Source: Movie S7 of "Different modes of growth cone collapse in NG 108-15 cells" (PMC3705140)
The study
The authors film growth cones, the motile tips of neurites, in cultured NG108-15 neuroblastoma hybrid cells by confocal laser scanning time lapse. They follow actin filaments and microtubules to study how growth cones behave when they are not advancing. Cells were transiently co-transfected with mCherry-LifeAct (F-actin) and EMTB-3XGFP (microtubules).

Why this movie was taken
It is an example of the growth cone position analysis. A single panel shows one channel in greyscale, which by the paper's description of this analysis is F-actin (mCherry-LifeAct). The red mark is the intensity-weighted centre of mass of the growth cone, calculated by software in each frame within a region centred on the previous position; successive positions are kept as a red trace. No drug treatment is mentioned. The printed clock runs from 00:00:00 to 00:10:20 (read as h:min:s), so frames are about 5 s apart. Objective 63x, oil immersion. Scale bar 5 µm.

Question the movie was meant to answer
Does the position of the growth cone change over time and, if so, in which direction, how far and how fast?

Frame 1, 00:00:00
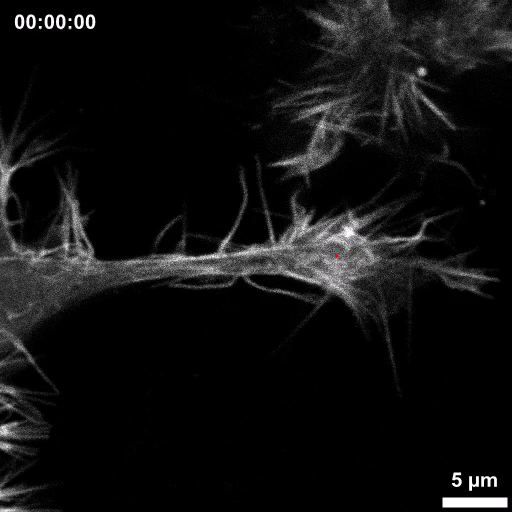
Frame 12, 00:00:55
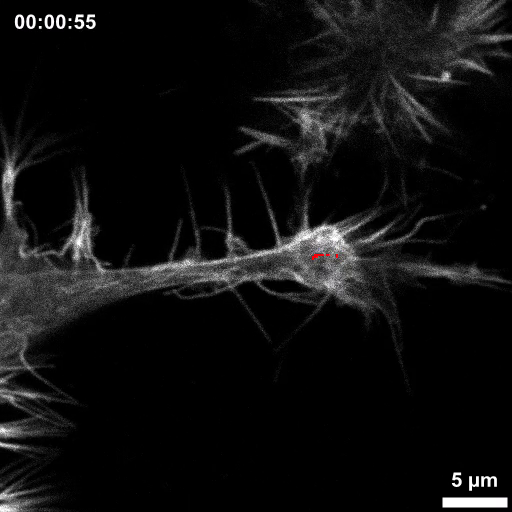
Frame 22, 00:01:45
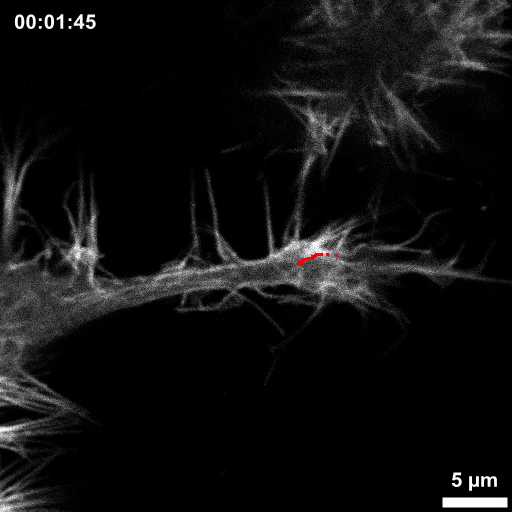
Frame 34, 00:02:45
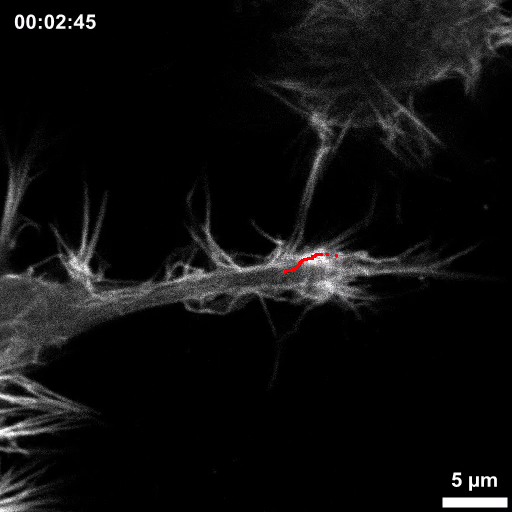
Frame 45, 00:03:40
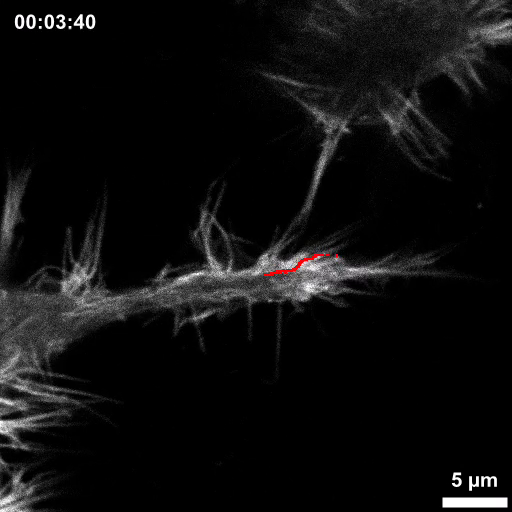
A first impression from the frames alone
The proximal neurite moves sideways minutes before the cone retracts strongly. Frames: by about 1:45 the proximal shaft and the neighbour-facing edge of the broader region have shifted away from the neighbour by roughly 2 µm (by eye), while the cone shows little sideways movement. Over the same time the far-flank edge of the broader region advances and bends the base of a previously straight filopodium. The notes describe the sideways swing mainly from 4:50. Established: a neurite can be pulled in by movement of the cell body as well as by contraction at its own tip. Inference: the off-field cell body may be translocating or re-spreading toward the far flank, so the 'growth cone retraction' may partly be a trailing process being reeled in. This would also fit the later turn of the track, although the field edge affects that turn.

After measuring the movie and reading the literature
Neurite base swings sideways before its tip retracts
In one filmed nerve-like cell, the body end of a neurite slid about 1.5 µm sideways and about 1 µm toward the tip in under two minutes, before the tip retreated fast; later the base moved with the retreating tip and matched up to about a third of its speed.

Limits first. This is one neurite in one movie. The swing is already under way in the first frame, the cell body lies outside the field, and nothing was cut or blocked. Cause is therefore untested. In the only other pull-retraction film opened, tracking of the cell region found no net movement, so no repeat is claimed.

What is seen is clear. By 1:45 both edges of the proximal shaft had moved away from the neighbouring cell by about 1.5-1.7 µm, reaching about 2 µm by 2:15. Internal texture agrees: 1.5-1.8 µm in the broad region, falling to 0.4-0.75 µm in the cone, while the neighbour and far-flank filopodia moved 0.2 µm or less sideways. Drift does not explain this. The shaft stayed straight and turned by about 5 degrees around the cone. The far-flank edge advanced and a filopodium kinked at its base.

The order is partly as claimed. The base passes a 0.4 µm sideways shift at frame 7, the distal shaft and cone at frames 17-23. But the cone front passes the same distance backward at frame 13, only half a minute after the base. What comes minutes later is backward movement of the distal shaft (frame 49) and fast retraction, 3-8 µm/min.

Is the cone being reeled in by the cell? Early on the base moves toward the cone, the opposite of reeling. Over the first five minutes the base accounts for roughly 16-35% of the cone rear's motion along the retraction direction, depending on how the tracking is run. Over the next two minutes it accounts for about a third, 2.2 of 6.3 µm. So a partial contribution is compatible with the first reader's idea, but shortening between base and cone is the larger part throughout. Shared motion also cannot say which end pulls which.

The broad region moves as a bulk, which fits spreading or translocation of the cell body toward its far flank, possibly within a general contraction. Neighbour-side filopodial bundles disappear as a second swing begins; cause is not shown.

The paper uses this film as a tracking example and plots displacement on a single axis. Its text and Figs. 2-7 do not report base or sideways movement. It attributes retraction to contraction of cone and shaft, which fits the shortening. Contractile retraction reaching both ends of a neuron is known (PMC4179426). What remains new is one measured case, and a caution that cone tracking alone mixes base movement with shortening.

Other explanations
1. Mainly reeling of a trailing process by soma movement: about 10%. For: base moves with the cone late, about 34% of its travel at frames 61-85. Against: early base motion is toward the cone; most of the change is shortening.
2. Whole-cell contraction drawing base and cone together, with the swing as a by-product: about 35% as driver, and compatible with the best reading. For: base and cone converge from the first frames; similar convergence of swelling and cone in S2. Against: base motion is mostly perpendicular to the shaft and the far-flank edge advances.
3. Loss of neighbour-side filopodial contacts lets the shaft swing or straighten: about 15%. For: bundles fade during frames 25-57 as the second swing begins. Against: first bundle is strong through the early swing and the shaft pivots rather than straightens. Fixed boxes also lose bundles that simply move away.
4. Drift or rotation of the field: under 3%.
5. Neighbour repelling or pushing: under 10%, not tested; contact is near the cone, where sideways shift is smallest.

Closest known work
Nearest paper opened: PMC3705140, the source; same cell and contractile retraction of cone and shaft. Left as new: measured motion of the neurite base, sideways and initially toward the cone, in one cell.
PMC4179426 (passages opened): drug-triggered myosin-II contraction retracts growth cones within minutes and reshapes somatodendritic morphology. Same: contraction across the neuron. Differs: hippocampal, drug-triggered, no sideways pivot in the passages read.
PMC8807500 (passages opened): growth-mechanics review with a retraction regime when contraction beats traction; cites reverse towing of the cell body. No such case found in passages read.
PMC7563147 (passages opened): myosin II in neurite retraction; mechanism only.
PMC11790904 (abstract only): membrane tension induces somal translocation in migrating neurons; forward migration.
PMC5544698 (abstract only): bulk forward movement during elongation.
Soma position set by balance of neurite tensions is recalled from memory; searches 24 and 32 did not return it, so it is only a lead.

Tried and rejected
Earlier statement that S2 repeats the soma advance: withdrawn after texture tracking found no net motion. Earlier single value for base share (0.8 of 4.6 µm): replaced by a range of about 16-35%, since backward tracking gave 1.39 of 3.94 µm. First tracker rounded positions between steps; replaced. Distal edge thresholds at x=210-280 were unreliable where filopodia joined. Far-flank fan moved about +1 µm in x (filopodial growth or shared cell advance), so only its y was used. A faint blob at (227,482) drifted steadily, up to about 26 px opposite to the shaft by frame 55; as a drift reference it would enlarge the shift, but it conflicts with the other references and was not used. Loss of side bundles as trigger of the early swing: not supported.

